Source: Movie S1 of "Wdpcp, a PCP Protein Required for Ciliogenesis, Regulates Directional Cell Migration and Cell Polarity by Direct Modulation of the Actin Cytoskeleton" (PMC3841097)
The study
The authors recovered a mouse line, Wdpcp-Cys40, from a chemical (ethylnitrosourea) mutagenesis screen. It carries a single-base change in Wdpcp that alters splicing and introduces an early stop codon. They use mutant embryos and cells to ask what the Wdpcp protein does in cilia, in planar cell polarity and in the cytoskeleton.

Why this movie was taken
It is part of the examination of motile cilia in the mutant, here those of the embryonic node. Live E8.0 mouse embryos were imaged by differential interference contrast (DIC), a transmitted-light method, so there is no fluorescent marker and grey levels do not report any protein. Two panels are shown side by side: left, wild type (labelled +/+); right, homozygous Wdpcp-Cys40 mutant (labelled m/m). Scale bar 10 µm in each panel. The frame interval and total duration are not stated, and no clock is printed; the file has 103 frames.

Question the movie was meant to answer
Do cilia in the embryonic node move, and how does any movement compare between wild-type and mutant embryos?

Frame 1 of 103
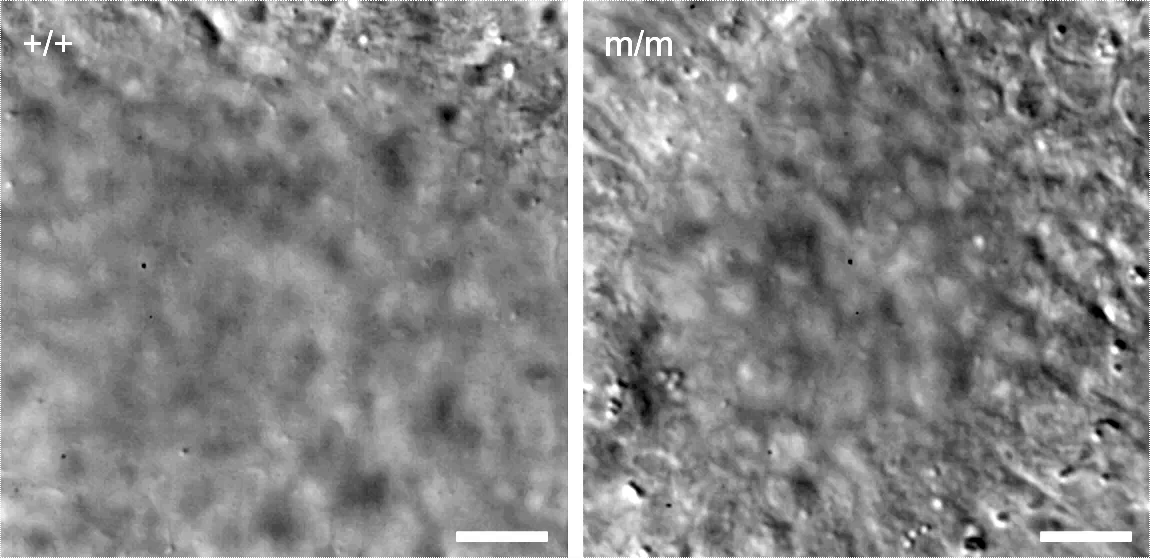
The ventral node of the E8.0 mouse embryo is a shallow pit whose floor cells typically each carry one cilium a few micrometres long. From other work, dynein motors slide the cilium's microtubule doublets so that it whirls, and planar cell polarity places its basal body toward the posterior side of the cell. The resulting tilt turns rotation into leftward fluid flow, which immotile cilia on the surrounding crown cells help sense, biasing Nodal signalling to the left. Wdpcp is the mouse relative of Fritz, a fly planar polarity effector, and vertebrate work also ties it to cilium assembly. Its loss could therefore leave node cells with few or no cilia, with cilia that do not beat, or with beating cilia that are badly tilted; the movie tests mainly the first two.

In both embryos the pit probably occupies the smooth, softly mottled area, where floor cells lie below focus, while coarser, granular cells at its margins are probably crown or neighbouring endoderm. This margin encloses more of the mutant field, which may reflect only focus or mounting. No cilium can be identified with confidence in either genotype, and a still cannot show beating, so neither presence nor motility can yet be judged.

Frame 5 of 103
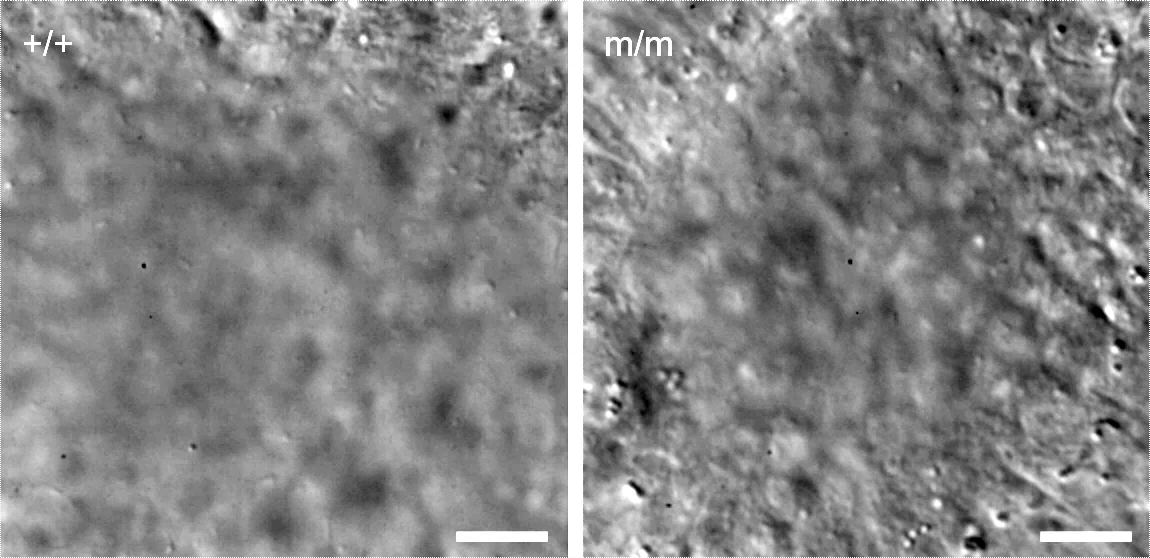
Node cells in both embryos now show moving cilia. Over the smooth wild-type pit floor and beside its granular margin, short flecks about 1-2 µm long appear, fade, shift slightly or change angle, while the cell texture beneath them stays fixed. They remain near the same spots, as expected of cilia anchored by their basal bodies. The focal plane probably lies above the floor and cuts each cilium as dynein-driven bending sweeps it around, so only a segment shows at any moment.

One dark speck drifts by about 1 µm across the wild-type pit. Cilia-driven flow could carry it, but diffusion or bulk fluid drift could too, and the embryo's left-right axis is unmarked.

In the mutant, small flecks and short segments change at dozens of sites spread over the pit, while the coarser granular cells outside it hardly change. Near the pit centre one cilium grows from a faint dot into a short upright segment, and another slanted one shortens. The coarse fixed texture makes these easy to miss, but mutant cells evidently do build cilia that move, so complete absence or immotility is already unlikely.

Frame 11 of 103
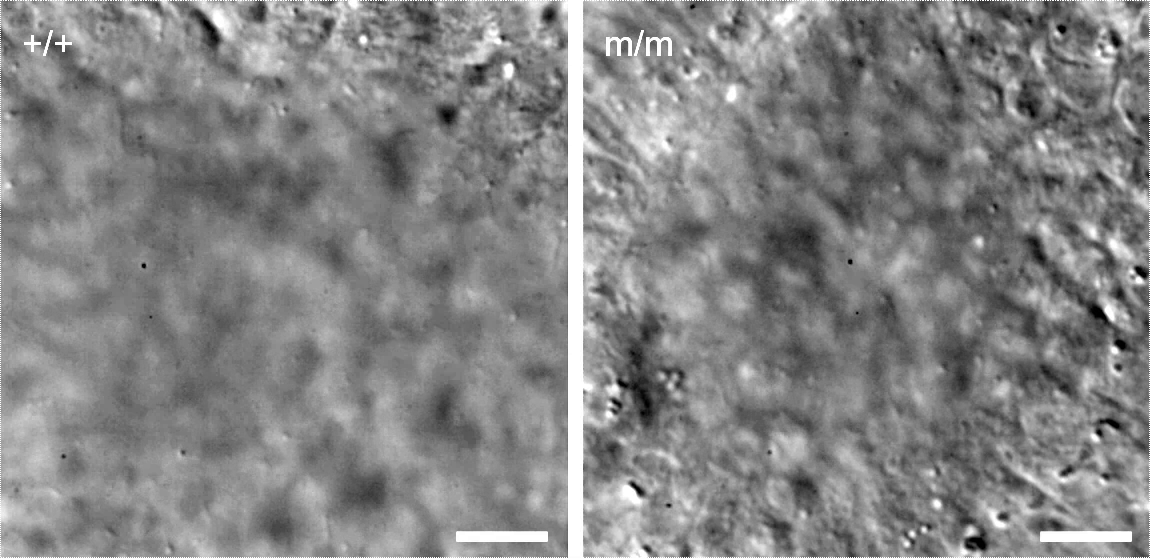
Wild-type node cilia keep beating, and successive poses now follow one another smoothly enough to see them sweep. Near the pit margin one cilium's visible part passes round its site in a steady counterclockwise arc as displayed, and an upright segment beside it grows and then thins. Across the pit a filament about 4 µm long comes to lie nearly whole in the focal plane, a size that suits a node cilium, so the shorter flecks are probably optical sections of similar cilia. Normal mouse node cilia turn clockwise seen from the ventral side [PMC3866868], but the viewing side here is not stated, so the displayed sense cannot be checked against that.

The dark speck turns round and comes almost back to its starting point, 1.4 µm in the opposite direction. A reversal like this suits local stirring better than steady drift.

Mutant cilia sweep too. One near the pit's lower edge stands upright at frame 5, tips over while anchored and is a nearly level fleck by frame 11, turning in the same displayed sense as the wild type. The static dark dots shared by both panels are probably optical dust.

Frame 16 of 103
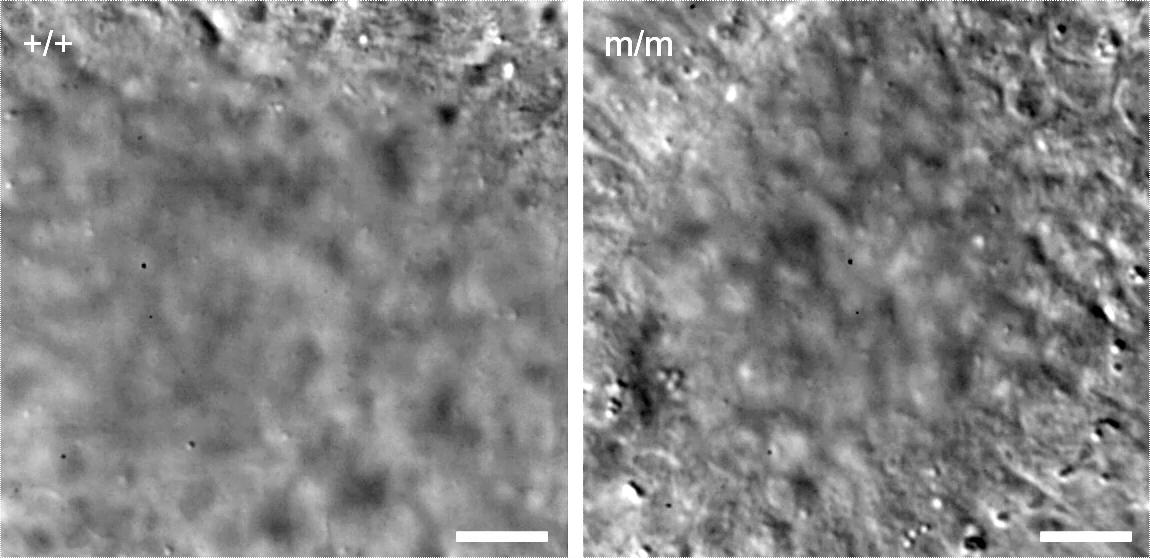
Cilia continue to swing in both genotypes. Near the centre of the mutant pit, a cilium seen as a streak about 2 µm long stays at one site while it shortens to a compact spot and fades. Elsewhere in the mutant pit a short upright segment emerges from the background and strengthens, and another site flashes from a bright spot to nothing within a few frames. These changes happen at different moments over fixed texture, as expected of separately anchored cilia swinging through focus under their own dyneins, and whole-field drift cannot produce them. Differences in length, number or beat rate between genotypes remain possible.

Wild-type flecks flicker along the margin as before. The 4 µm filament across the pit stays in view in nearly one upright pose, so it moves much more slowly than its neighbours at this stage.

The speck turns again and retraces about 1.4 µm toward where it was at frame 5. Two reversals in ten frames point to an oscillating local flow or a tethered particle. I see no comparable tracer over the mutant pit, so its flow cannot be judged.

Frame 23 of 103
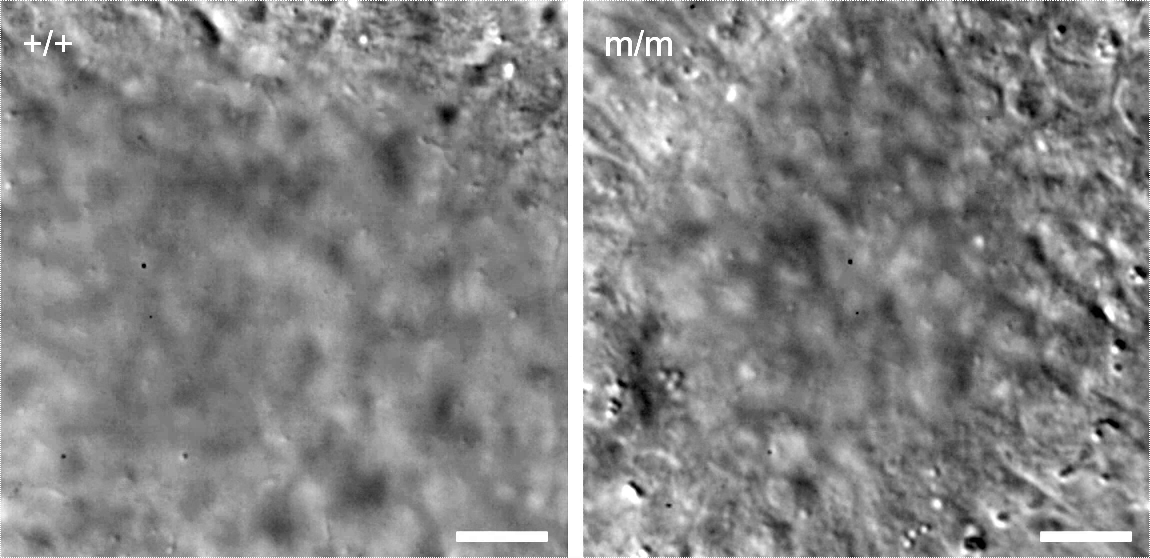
Wild-type node cilia keep beating, and some now repeat an earlier pose. Just inside the granular pit margin, a thin filament about 3-4 µm long comes to lie nearly level and then tilts, and a second segment of similar slant joins it. Nearby, an upright cilium returns about 12 frames after it last stood there, with a similar build-up and fading. That repeat suits whirling about a fixed base. The smooth change of pose from frame to frame makes it unlikely that whole turns are being skipped, but with no frame interval it gives no rate in hertz.

The speck reverses once more, moving about 1.6 µm back past its starting level along a curved path. It seems to circle, as a particle stirred by a neighbouring cilium would.

Mutant cilia also go round. The cilium that had tipped over near the pit's lower edge hooks out on the opposite side of its base and swings up to level, and another falls from upright to level and leaves focus. At a third site a slanted segment returns about 16 frames after it last showed. Mutant node cells therefore carry cilia that can whirl.

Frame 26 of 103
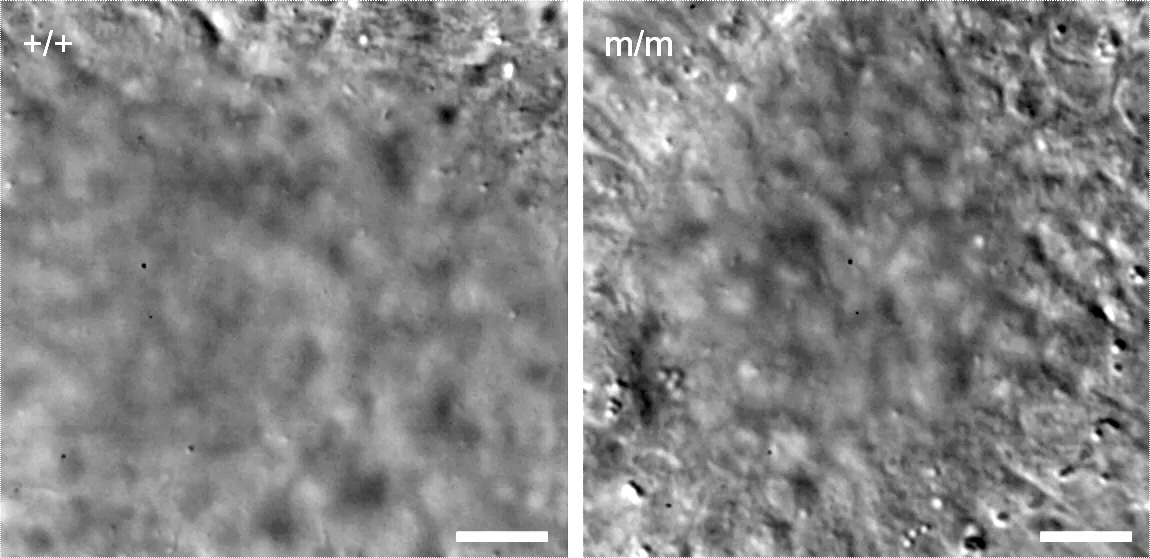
Wild-type node cilia swing through steeper poses while staying anchored. The long filament inside the pit margin tilts further, shortens to a thick streak and by the last frame shows as a nearly level segment about 2 µm long, slightly deeper in the pit. This gradual sequence supports reading short flecks as partial views of whole cilia, and suits one filament swinging round its base. Mouse node cilia are about 4 µm long and rotate at roughly 10 Hz [PMC6124027], but without a frame interval the rate here cannot be compared.

The wild-type speck turns yet again and moves about 1.2 µm, back along the line it came from, which adds to the evidence for local stirring.

Mutant cilia move over the same three frames. One slanted segment drops lower and lengthens to about 2-3 µm, another slanted one fades, and the cilium near the pit's lower edge passes from a level segment through a dot toward upright. One bright dot persists unchanged for now, which could be a cilium seen nearly end-on. Motility is therefore present in many mutant cells at once.

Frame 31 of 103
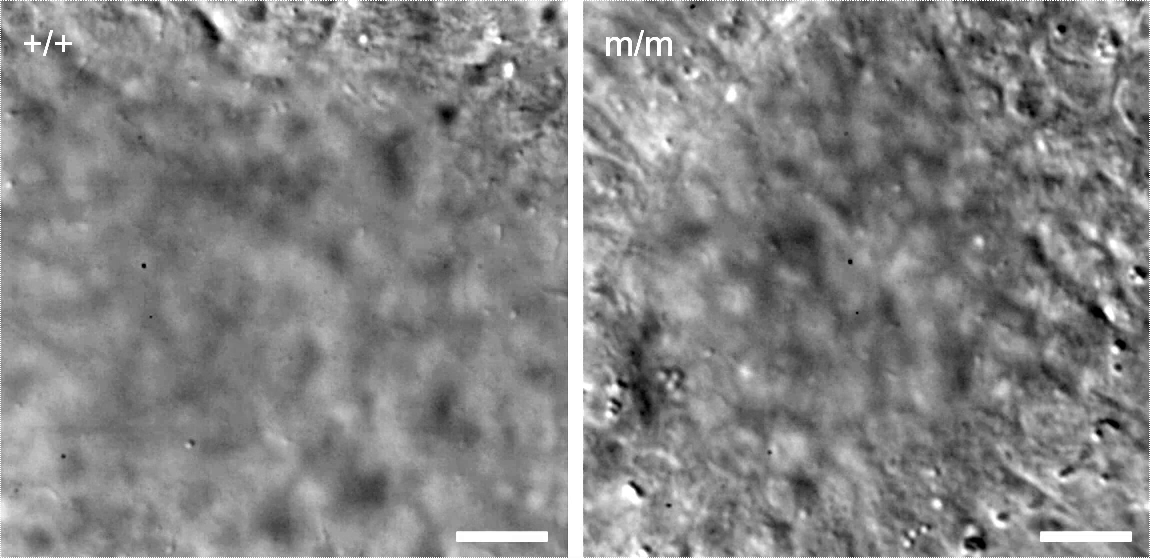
Cilia in both nodes keep whirling, and a mutant cilium now completes a turn. Near the mutant pit's lower edge, the cilium that stood upright at frame 5 and then went over, round the far side and back stands upright again around frames 27-29. A full turn there has taken about 22 frames, in an orderly sequence of poses that noise or focus flicker would not give. A bright dot seen nearly unchanged in the last interval opens into a tilted segment, as a cilium seen end-on would when it leans over.

In the wild type, neighbouring cilia pass through focus at different moments. Near the granular margin a filament swings to upright, shrinks, and is followed by a short level segment and a curved one, while a slanted fleck about 2 µm long holds a similar pose with varying contrast. That one could be a slower cilium or one seen nearly end-on.

The wild-type speck ends only about 0.5 µm from where it began but travels about 1.5 µm on the way, so it has looped rather than slowed.

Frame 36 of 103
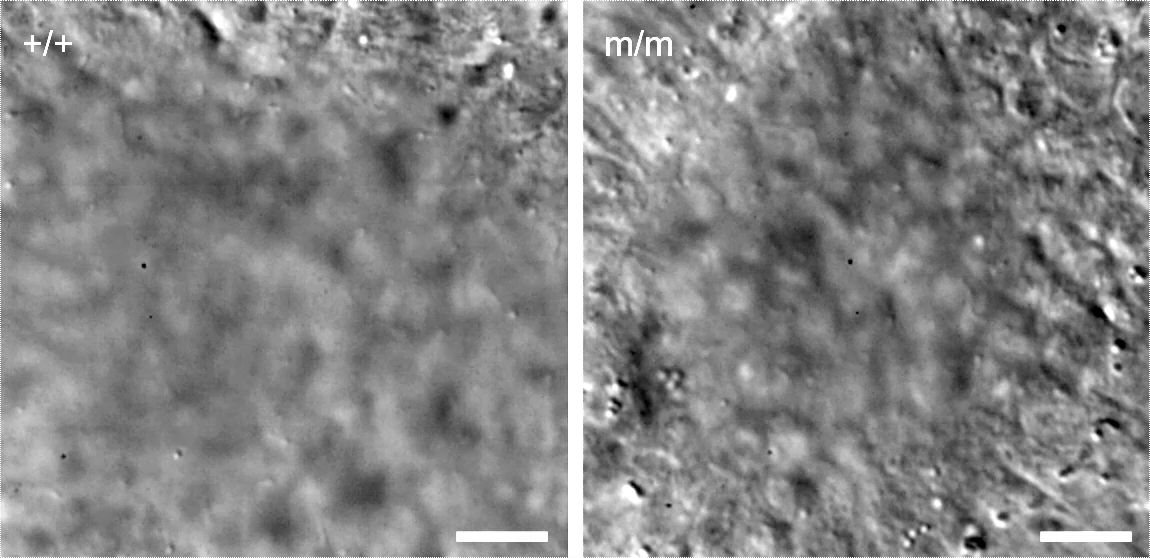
Wild-type node cells go on sweeping their cilia through focus. Just inside the granular margin, a curved filament about 3 µm long strengthens and persists over two or three frames, then shrinks to a short fleck, while a separate fleck appears nearby. This again fits anchored cilia at different points of their cycles. One small bright point over the pit keeps its place and shape throughout, so it could be a particle or a cilium seen end-on.

The wild-type speck moves about 2 µm, farther than one of its earlier swings, and its contrast changes as if it also shifts in depth. Its looping path may itself be drifting, as expected of a particle passed along by local ciliary stirring.

In the mutant, several cilia change pose in step with their own cycles. The one near the pit's lower edge tips from upright through slanted to level, repeating its earlier sequence. The one that opened from a dot lies down to level, and the central cilium, slow until now, rises from nearly level to upright. Mutant cilia about 2-3 µm or longer are thus common, and they beat.

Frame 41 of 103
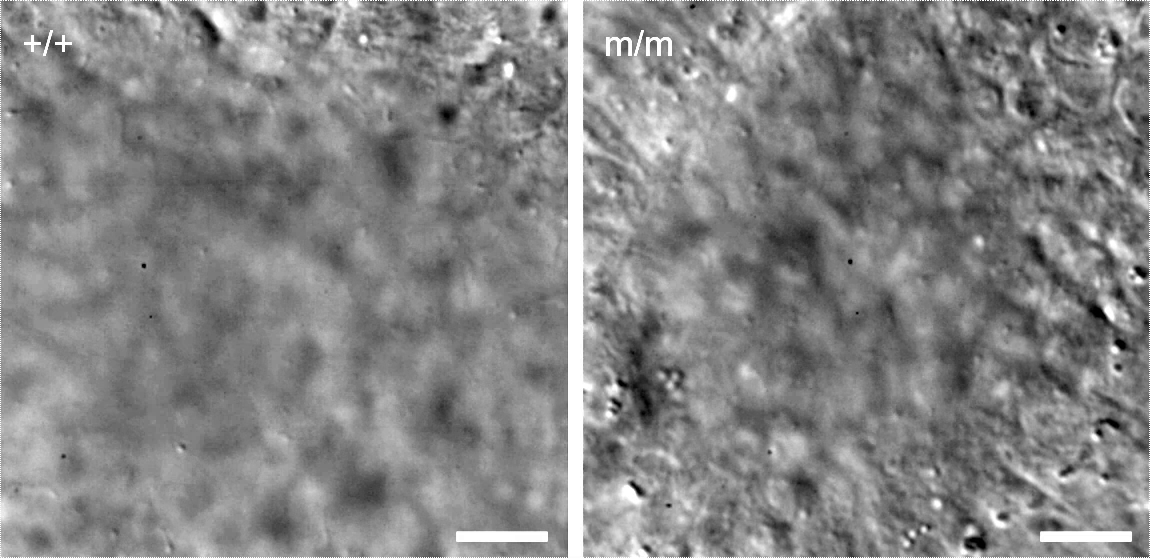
Wild-type node cilia again sweep through focus, and near the granular margin one or two come to lie almost flat. A short fleck there lengthens over successive frames, and by the end a thin, nearly level line, about 4-5 µm long, spans the site. It closely repeats the flat pose seen there near frame 21, about 20 frames earlier, so the same cilium or pair has probably come round again. That is near the full length of a node cilium, although two neighbours lying end to end could produce the same line. Farther into the pit, a slanted fleck shows for about two frames and then disappears.

The wild-type speck moves about 0.9 µm, partly back on its last course, which again fits local stirring.

In the mutant, the cilium near the pit's lower edge passes through a compact spot and re-emerges on the other side of its base, as it did about 20 frames before. A segment elsewhere hangs down for two frames and is gone, and the central cilium stays upright. Several mutant cilia are therefore rotating repeatedly, while the central one moves slowly.

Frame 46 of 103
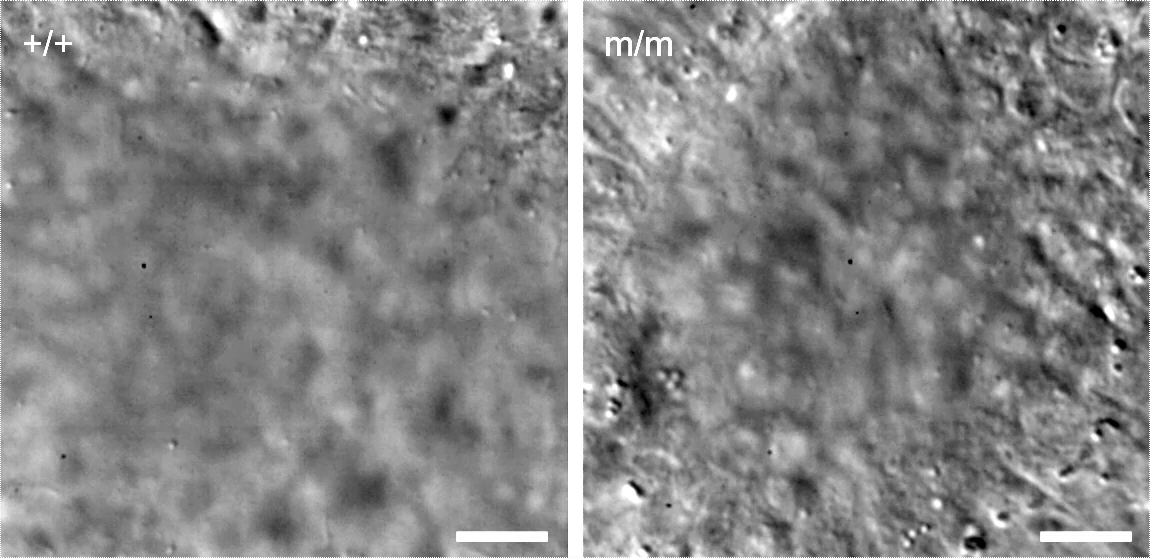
Wild-type node cilia leave the flat pose of the previous sample and reappear as short segments, as expected of anchored cilia swinging through the focal plane. The long, nearly level line near the granular margin is gone by the next frame. Just beside the margin, a curved segment shows for about two frames and then gives way to a short fleck, while a neighbouring fleck stays near one site with changing contrast. Farther into the pit, paired flecks appear only late. Their separate timing again fits cilia at different points of their cycles.

The wild-type speck moves about 1 µm over a curved path of about 1.6 µm, in keeping with its earlier loops.

In the mutant, one cilium falls from upright through slanted to level in about four frames. It made the same movement near frames 16-19, so its turn takes about 26 frames. Nearby a curved filament sweeps outward and leaves focus. The slanted central fleck, by contrast, stays in place with only slight contrast changes, so it is a slow or paused cilium among moving neighbours.

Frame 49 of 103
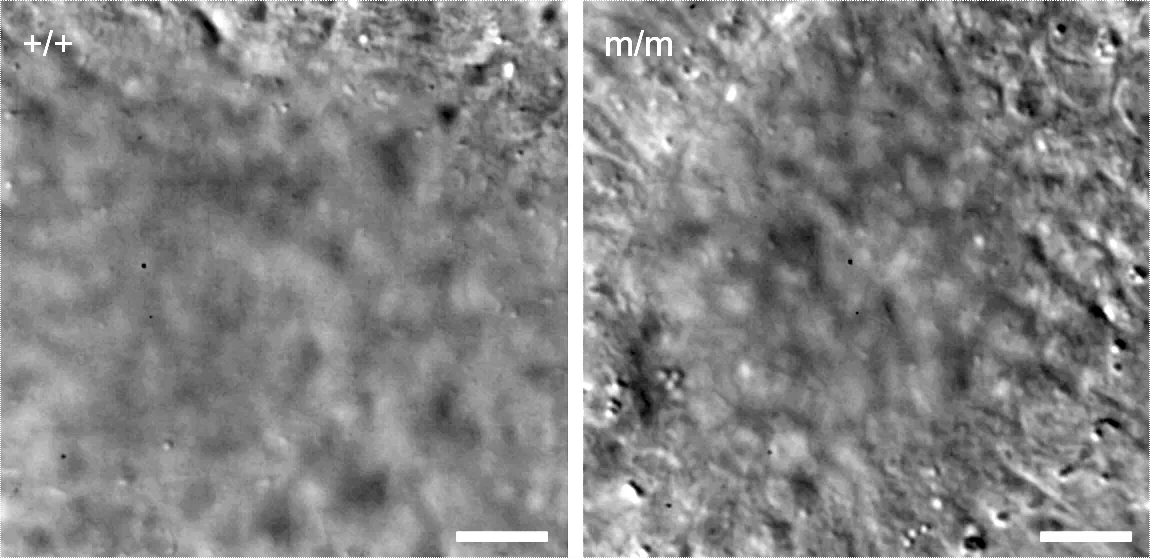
Wild-type node cilia continue to swing about fixed bases, each on its own schedule. Near the granular margin, a paired fleck about 1-2 µm long stays at one site while turning from slanted to nearly level. Closer to the granular cells, another keeps its place but changes shape, and a new fleck appears near it only in the last frame. Farther into the pit, two flecks seen together weaken, and one is lost before the other. Such separate changes over a still cell background again suit individual dynein-driven cilia rather than tissue movement.

The wild-type speck moves only about 0.7 µm, part of one of its loops.

In the mutant, the slanted central fleck remains almost unchanged, as a stationary or very slow cilium would. Its neighbours do not: at one site a dot opens into a slanted segment, and the cilium that had just fallen to level fades from focus. The still central fleck therefore says little about the mutant node as a whole, where most visible cilia move.

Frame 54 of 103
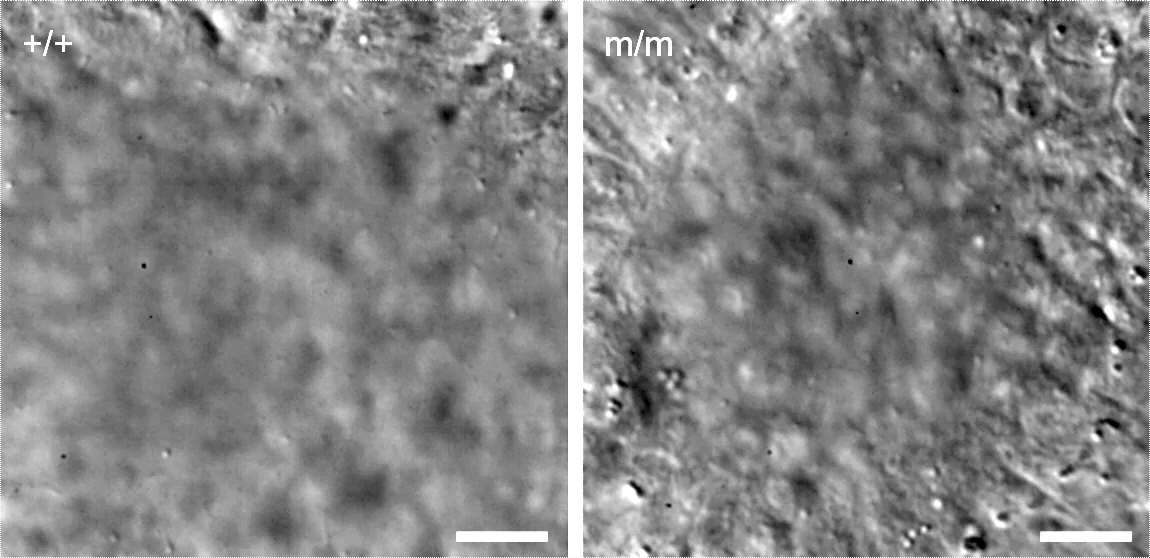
Wild-type node cilia again reach a flat pose only briefly. One near the granular margin is a small fleck at first, then within a frame a level streak about 2 µm long, then shrinks back and is lost. It lies where the long line formed and comes about ten frames after it. Deeper in the pit, a second makes a similar flat streak and disappears, and a separate fleck shows there later. By contrast, a thin curved line about 3-4 µm long beside the margin keeps nearly the same pose through most of the interval, so it could be a slow or immotile cilium, or a cell edge.

The wild-type speck moves about 0.9 µm along another curve.

In the mutant, the cilium near the pit's lower edge stands upright for the third time and leans over in the same sense as before, again about 22 frames after its previous pass. Another rises and then tilts within three frames. The slanted central fleck softens late, as a slow cilium leaving focus might. Regular return at one site, with the same order of poses each time, is what dynein-driven rotation should give, so mutant motility is not in doubt.

